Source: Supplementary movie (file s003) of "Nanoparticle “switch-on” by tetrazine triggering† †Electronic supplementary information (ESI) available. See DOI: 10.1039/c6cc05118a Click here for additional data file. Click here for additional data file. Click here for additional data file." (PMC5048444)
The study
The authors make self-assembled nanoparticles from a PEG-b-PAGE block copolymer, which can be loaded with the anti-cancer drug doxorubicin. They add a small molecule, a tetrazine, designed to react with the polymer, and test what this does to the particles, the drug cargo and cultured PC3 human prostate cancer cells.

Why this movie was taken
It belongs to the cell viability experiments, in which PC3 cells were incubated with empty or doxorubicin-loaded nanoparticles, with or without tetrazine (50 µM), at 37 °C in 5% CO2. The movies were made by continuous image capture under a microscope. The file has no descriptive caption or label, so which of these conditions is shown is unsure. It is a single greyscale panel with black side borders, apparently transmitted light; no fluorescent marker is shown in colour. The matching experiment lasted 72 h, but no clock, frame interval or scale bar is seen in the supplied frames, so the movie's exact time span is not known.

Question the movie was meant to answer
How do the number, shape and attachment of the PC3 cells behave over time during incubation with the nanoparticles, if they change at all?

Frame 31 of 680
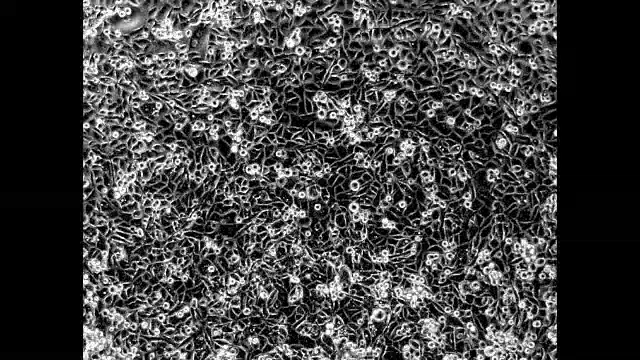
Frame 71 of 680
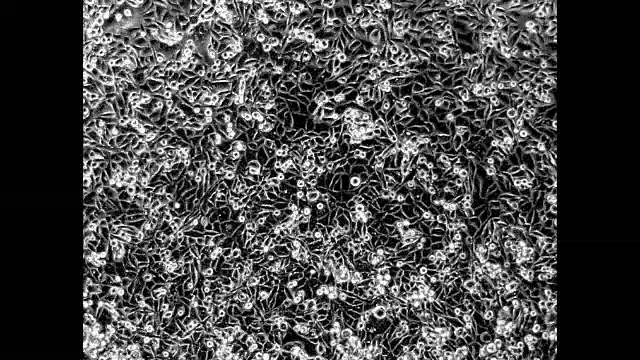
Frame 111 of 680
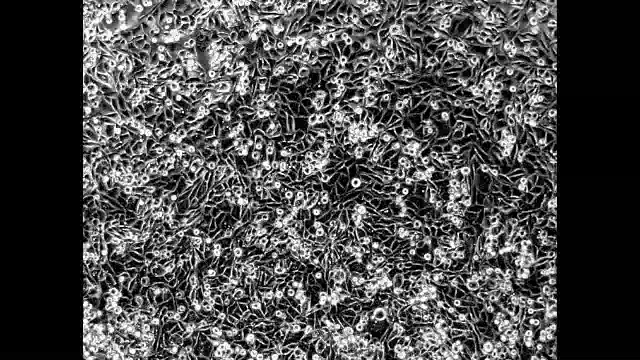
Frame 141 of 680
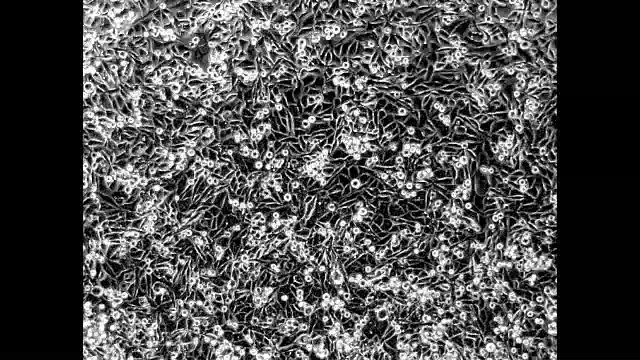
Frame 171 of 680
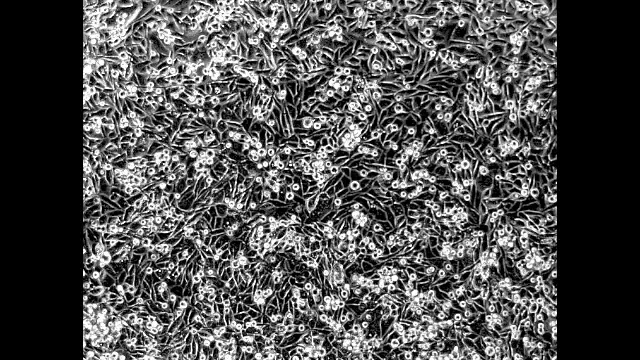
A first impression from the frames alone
A long-rounded cell becomes a touching pair that stays together, turns and never respreads: possible failed abscission. Seen: one large bright-rimmed sphere holds its place from frame 20 to 171, and a touching pair of smaller spheres occupies that place at 191. A round pair can be followed there for much of the movie, turning and sometimes slightly separated (401) or touching (464). Established: adherent daughters usually flatten within a few hours, and an uncut midbody can hold sisters together. Inference: nearby rounded clumps swap neighbours, so a pair that stays together suggests a bridge between the two cells rather than general stickiness. A long-delayed mitosis followed by failed abscission would fit DNA damage or a spindle fault. Pictures are sparse, so later identity is less certain than the split.

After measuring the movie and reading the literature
A long-round cell divides; daughters stay paired
In one case, a prostate cancer cell that had been a ball for at least 19 hourly images split into two equal smaller balls that stayed side by side for probably 38 hours, longer than nearly all other round pairs in the movie, but whether an uncut bridge held them together cannot be seen.

This is one event in one of two movies, and the tests that would settle its cause (chromosome, midbody and dye-transfer labels) cannot be run on an unlabelled file.

What is seen is solid. The file holds 68 images, each repeated ten times, taken hourly according to the supplement. One large round PC3 cell stays in place for images 1-19. In image 20 two equal smaller spheres sit on its spot. Ring radius falls from 3.5 to 2.75 px, close to halving at constant volume, and no other detected ring lies within 18 px in images 20-21. This is almost certainly a division.

The daughters stay 5.9-9.2 px apart, turning and wandering together, to image 58 on a hand-seeded track. An automatic follower agrees up to image 37, so about 18 hours are independently supported; later identity is probable. After image 57 one partner may flatten.

Is the pairing unusual? Yes, on the better of two controls: only 1 of 56 other isolated round pairs in this movie lasted as long by the same follower. Some were scored apart through tracker error, so the contrast is overstated, but it speaks for the first reader's premise and against my earlier view.

The cause remains open. Long rounding is not proof of mitotic arrest: 42 ring tracks last 19 hours or more, and most of 12 sampled hold up by eye. Yet only this one was already round by image 2, and only this one split cleanly. A dark gap opens between the sisters in images 26 and 28-30 and closes again. That excludes a broad link but not a thin bridge, which would be invisible at an estimated 2.5 µm per pixel.

I give 55% to sisters staying together without a bridge, 33% to an uncut bridge caused by poor attachment, and 5% to drug or spindle damage. The well keeps its spread layer while s002 loses it, resembling the empty-particle panel of Fig. 4, though no label confirms this.

The nearest paper opened, on detached fibroblasts, reports both outcomes: sisters joined by a bridge for more than 40 hours, and Ras-transformed sisters that are cut yet stay associated. What is new is only a single unlabelled PC3 example on a crowded layer. The source paper reports bulk viability and does not mention the event.

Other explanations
1. Uncut bridge after division without adhesion: about 33%. For: pair outlasts 55 of 56 other pairs, turns as a unit; detached fibroblasts keep bridges more than 24-40 h. Against: no bridge visible, though at an estimated 2.5 µm per pixel a thin one would not be; a dark gap opens, which excludes only a broad link; sisters can stay paired after complete abscission.
2. The reader's drug or spindle fault with long mitotic arrest: about 5%. For: other wells had doxorubicin; this cell is round before dividing for at least 19 h. Against: this well keeps its spread layer and s002 does not, fitting Fig. 4a (empty particles plus tetrazine) rather than 4b (inference, files unlabelled). A low doxorubicin dose is not excluded. No chromosome marker.
3. Sphere leaves, two unrelated cells arrive: about 2% (same spot, equal size, conserved volume, nothing nearby).
4. Partner exchange after image 37: about 20%, compatible with any of the above.
5. Drift, repeated frames or display artefact: excluded for the split.

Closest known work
Nearest: PMC6702736 (opened, passages): detached mitotic fibroblasts stay two-lobed 25 h or more without abscission, with septin-held bridges for more than 40 h; Ras-transformed daughters complete abscission yet stay associated because they cannot migrate apart. Same: round daughters stay together for about a day or more. Different: fibroblasts in suspension, with stains. Left as new: only one unlabelled PC3 example on a crowded layer.
PMC5058720 (opened, passages): about 90% of adherent fibroblasts finish in 2-3 h, none of the detached ones do.
PMC5823655 (opened, passages): such bridges break by tension after re-adhesion.
PMC3741384 (opened, passages): division in suspension gives many-lobed bodies.
PMC7594744 (not opened, abstract only): bridged embryonic stem cell sisters.
No paper found on PC3 daughters paired above a layer.

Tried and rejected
Split finder at track ends missed the known split; its zero is void. The corrected finder recovers it. A relaxed finder gave 14 in main, 0 in s002, mostly touching cells in clumps. First pair follower lost this pair at image 25; its control (165 pairs, 13 apart, 0.76 together at 5 h, 20 at risk) was too censored and gave the opposite impression to the better one. Encounter control: 8 cases in main, 1 separated, script stopped on s002; uninformative. Improved follower: passes on this pair for 18 images, and its result (1 of 56) went against my first view that the pairing was unremarkable, so I lowered the ordinary explanation from 70% to 55% and raised the bridge from 20% to 33%. Gallery of other long-lived large round cells: no second clear case.

